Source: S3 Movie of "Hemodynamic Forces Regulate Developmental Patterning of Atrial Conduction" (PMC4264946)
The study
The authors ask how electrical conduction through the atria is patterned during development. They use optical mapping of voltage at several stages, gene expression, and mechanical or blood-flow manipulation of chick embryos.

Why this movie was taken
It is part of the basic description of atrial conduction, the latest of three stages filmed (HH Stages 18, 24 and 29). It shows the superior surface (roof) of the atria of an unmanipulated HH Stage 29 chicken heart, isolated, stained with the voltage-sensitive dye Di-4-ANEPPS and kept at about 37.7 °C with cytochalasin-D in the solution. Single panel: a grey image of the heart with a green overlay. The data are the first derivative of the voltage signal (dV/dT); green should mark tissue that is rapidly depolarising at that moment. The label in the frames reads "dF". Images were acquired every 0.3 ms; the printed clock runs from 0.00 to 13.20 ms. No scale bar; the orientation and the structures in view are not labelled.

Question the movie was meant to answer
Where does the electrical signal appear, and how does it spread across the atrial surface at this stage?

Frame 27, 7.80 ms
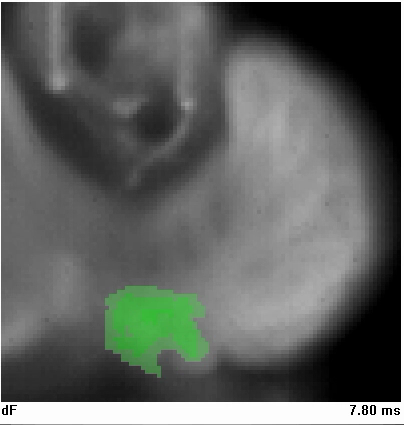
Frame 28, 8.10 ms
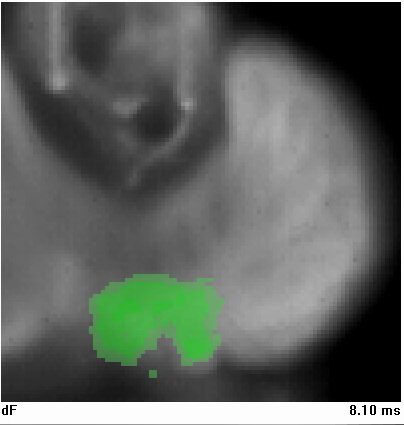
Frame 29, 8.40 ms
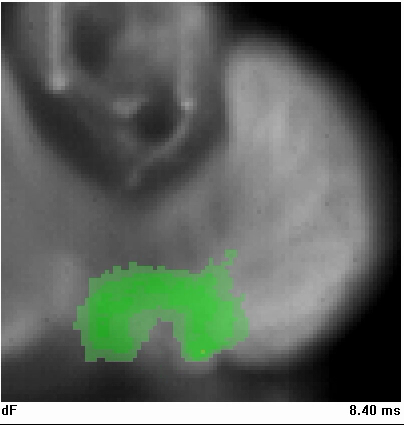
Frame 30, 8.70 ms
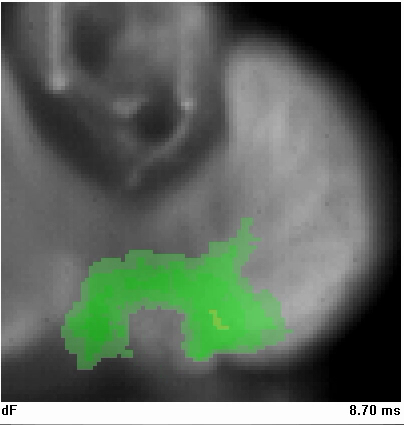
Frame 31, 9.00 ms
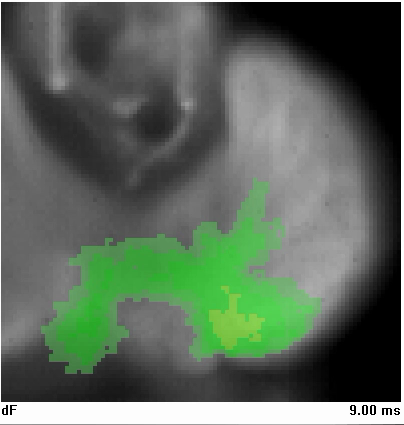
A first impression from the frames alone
Conduction speeds up abruptly at the roof–lobe boundary while the medial front does not. Seen: from 7.50 to 8.10 ms the lateral and medial fronts gain similar ground per interval. As the lateral front crosses into the lobe base (8.10–9.00 ms) its gain roughly doubles and then becomes about three times larger. The medial front of the same wave changes much less until about 8.70 ms. This control argues against a simple release from wavefront curvature as the patch grows, because that should speed up both sides. Inference: the wave crosses a boundary between slower roof tissue (perhaps smooth-walled or sinus-related) and faster lobe muscle (perhaps early trabeculated, with more connexin or sodium channel). The change looks like a step rather than a gradient, and its place matches a visible anatomical border. Alternatives are larger optical signals crossing threshold earlier in the bright lobe, or surfacing of a deeper wave.

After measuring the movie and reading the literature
Heartbeat signal speeds up entering atrial muscle bundles
In one embryonic chick heart the electrical wave starts slowly on the atrial roof and runs roughly two to four times faster as it spreads into the right atrium, while the side heading left does not speed up; the paper already maps fast muscle bundles there.

The cause of this speed-up cannot be tested here: there are no raw traces, pacing, sections or second Stage 29 movie. What can be tested is whether it is real, and it is, in one beat of one heart.

I timed each camera cell by the start, end and midpoint of its coloured interval. Going right, midpoint speed rises from 2.3 to 8.8 cells per frame; onset (2.5 to 8.3) and offset (2.2 to 9.9) agree. The ratio is at least 2.9 in 9 of 9 rows of the strip, but only about 2 in the rows above it. By rays from the source, 8 of 9 directions toward the right lobe at least double, and 0 of 10 directions up and leftward do. These counts are neighbours, not independent samples. Bigger signals in the bright lobe cannot fake this: a simulated constant-speed wave with up to a threefold amplitude step gave ratios of only 0.6-1.4.

Several measurements go against the first reader. The change is not a step at a border: a ramp fits better and the fitted break wanders from 8 to 28 cells. The two sides do not clearly start alike; from my chosen origin the left-going side is faster at first and then slows slightly. The fast tissue is two tongues, not a whole lobe, and the diagonal tongue is slower than the lobe base (5.8 against 7.7). Neither younger movie repeats a step: Stage 24 shows only a mild 1.7-fold rise, Stage 18 none. The paper's sham Stage 29 heart (Fig 5C) shows tongues but no clear slow entry zone.

The best explanation is passage from slower roof into fast pectinate bundles, perhaps with some inner-wall travel. That is the authors' explanation too. Fig 1E plots the isochrones of apparently the same heart, crowded at the entry and wide in the right lobe; Fig 1F-G lay the fast fingers over the bundles. The movie legend points to rapid conduction along right atrial bundles, and the Discussion names slower thin-walled muscle. Cx40 and Nav1.5 are enriched in bundles. The reader's mechanism is therefore largely published; its step and its sinus-related slow roof are not supported.

Left over is only the local size and one-sidedness of the speed-up, and the possibility that the leftward route near the 'BB' label is not yet fast. Peak-time speed maps of the paper's eight Stage 29 hearts, with bundle and pacemaker markers, would settle it.

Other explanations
1. Larger signals crossing the threshold early. For: level rises with brightness. Against: offset accelerates most, and simulation gives at most 1.4x. About 3% as sole cause.
2. Curvature or source-sink release. For: slow near the source, gradual rise. Against: 0 of 10 rays at 90-180 deg reach 2x. About 10% as main cause; may contribute.
3. Early inner-wall travel in bundles surfacing nearly together, so surface speed overstates true speed. For: bundles project inward (Fig 2G-H, 4A); highest speeds lie between tongues. Against: ordered coherent isochrones. About 25% as contributor, compatible with the best explanation.
4. Slow sinoatrial transition zone at the entry. For: slowest zone measured is the right half of the source, 2.5. Against: left half of the same source is not slow (4.2-5.3 on 150-180 deg rays); no marker data; not evident in Fig 5C. About 15% as contributor.
5. Foreshortening: should lower apparent speed toward the curved rim (inference); unlikely.

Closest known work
PMC4264946 (source; opened, parts read): nearest. Same movie, fast-bundle explanation, isochrones plotted. Left over: only the size of the local speed-up and its one-sidedness.
PMC8068396 (opened, passages): reviews gradient and exit-pathway models of the node-atrium interface; no chick atrial speed map in the passages read.
PMC6331446 (opened, passages): trabecular geometry can explain activation in embryonic mouse ventricle; same principle, different chamber and species.
PMC3997424 and PMC13314122 (search extracts only): node-atrium gradient models; Bachmann's bundle in adult mouse.
The source's refs 15 and 35 on atrial bundles were not found in the open search.

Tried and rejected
True peak time from overlay colours: too few levels. Brightness/threshold artefact: rejected by offset timing and simulation. Symmetric curvature release: rejected as main cause. Single fixed border: rejected, as the fitted break wanders. Absolute speed: no scale bar.

